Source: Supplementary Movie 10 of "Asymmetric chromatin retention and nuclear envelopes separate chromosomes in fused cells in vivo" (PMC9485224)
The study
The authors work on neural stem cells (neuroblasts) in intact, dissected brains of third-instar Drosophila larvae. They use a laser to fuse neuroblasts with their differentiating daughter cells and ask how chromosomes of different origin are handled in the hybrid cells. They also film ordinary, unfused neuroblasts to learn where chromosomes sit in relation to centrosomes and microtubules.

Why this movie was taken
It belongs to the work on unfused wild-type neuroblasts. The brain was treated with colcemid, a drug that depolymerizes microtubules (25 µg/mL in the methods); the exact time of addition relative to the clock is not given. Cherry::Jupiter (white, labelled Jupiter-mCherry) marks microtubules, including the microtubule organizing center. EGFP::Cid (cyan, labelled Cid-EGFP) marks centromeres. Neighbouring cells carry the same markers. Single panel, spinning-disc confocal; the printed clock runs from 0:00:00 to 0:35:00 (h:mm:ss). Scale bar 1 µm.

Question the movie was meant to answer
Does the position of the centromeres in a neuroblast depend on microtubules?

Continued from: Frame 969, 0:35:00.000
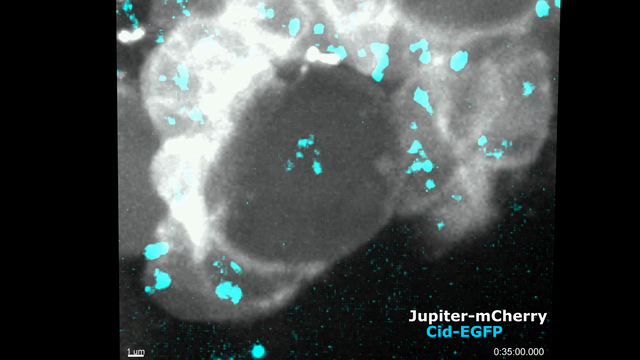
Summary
In larval neuroblasts, an interphase aster grows from an organizing center at the apical cortex. If its microtubules act on centromeres across the nuclear envelope, they could keep them clustered on that side. At 0:00 a bright Jupiter focus, labelled by the authors as the apical organizing center, sits about 3 µm from a large Cid clump at the edge of a nucleus that excludes Jupiter. Under colcemid the focus fades by 5:00 and is gone by 8:00. The centromeres first lose grouping, splitting into several spots from about 3:30 while staying on the apical side. Jupiter exclusion from the nucleus ends at about 8:00–9:00, and the centromeres then lose position: by 11:30 they form a loose column about 4 µm from the former focus. From 14:00 to 18:00 Jupiter instead pools in the cell's middle, as free tubulin does after envelope breakdown in colchicine-treated fly embryos (PMC4114980), so the cell has very probably entered mitosis. Dispersal peaks near 16:00, when four spots span about 5.5 µm. Afterwards the centromeres draw together and open repeatedly, ending at 35:00 in an arc of about 2.2 µm. Small Jupiter patches at the margin, some lasting for minutes, show no fibres and gather no centromeres. No spindle or anaphase appears, which fits arrest.

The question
Only partly. The order agrees with microtubule-dependent position: the aster goes, the centromeres spread and leave the apical side, and no lasting cluster re-forms there. The key frames are 0:00 (cluster beside the focus), 3:30–6:30 (aster fading, cluster split), 8:00–9:00 (focus and nuclear exclusion gone), 11:30–12:30 (position lost) and 16:00 (widest spread, Jupiter pooled centrally). The main confound is mitotic entry. In the study's untreated neuroblast with marked chromatin, the centromeres also open into an apical arc of separate spots for some minutes and leave that side when the envelope breaks down. Neither early loosening nor later scatter can therefore be credited to the drug alone. What clearly differs from untreated cells is the lost apical focus, which normally stays bright into mitosis, and the absence of a spindle that would align the chromosomes. The movie follows one cell and suffers focal drift, especially early. It cannot show attachment or pulling. A neuroblast treated early in interphase would be the cleaner test.

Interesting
First, small neighbours often keep large, compact Cid clumps late in treatment, notably beneath the neuroblast at 29:00 and 35:00. Differentiating cells may cluster centromeres through chromatin contacts rather than microtubules. Confidence is low, because clumps also split and drug action may differ. Three-dimensional imaging with lineage markers and colcemid washout would test it.

Second, the neuroblast's middle changes from darker than its cytoplasm (to about 7:00) to about a third brighter (15:00–16:00), then fades towards even. Tubulin and Jupiter may be retained where a spindle would form even without microtubules. Confidence is moderate, since focus shifts too, but the small cell beneath still appears to exclude Jupiter at 35:00. A lamin or nuclear-import reporter with a histone marker would decide.

Third, very bright, short Jupiter bodies persist between cells, as at 21:30 and 35:00. They could be midbody remnants with drug-resistant bundled microtubules. Confidence is low, since the body above the neuroblast looks round early and bar-shaped later, which also fits debris. Midbody markers and acetylated-tubulin staining after colcemid would test this.

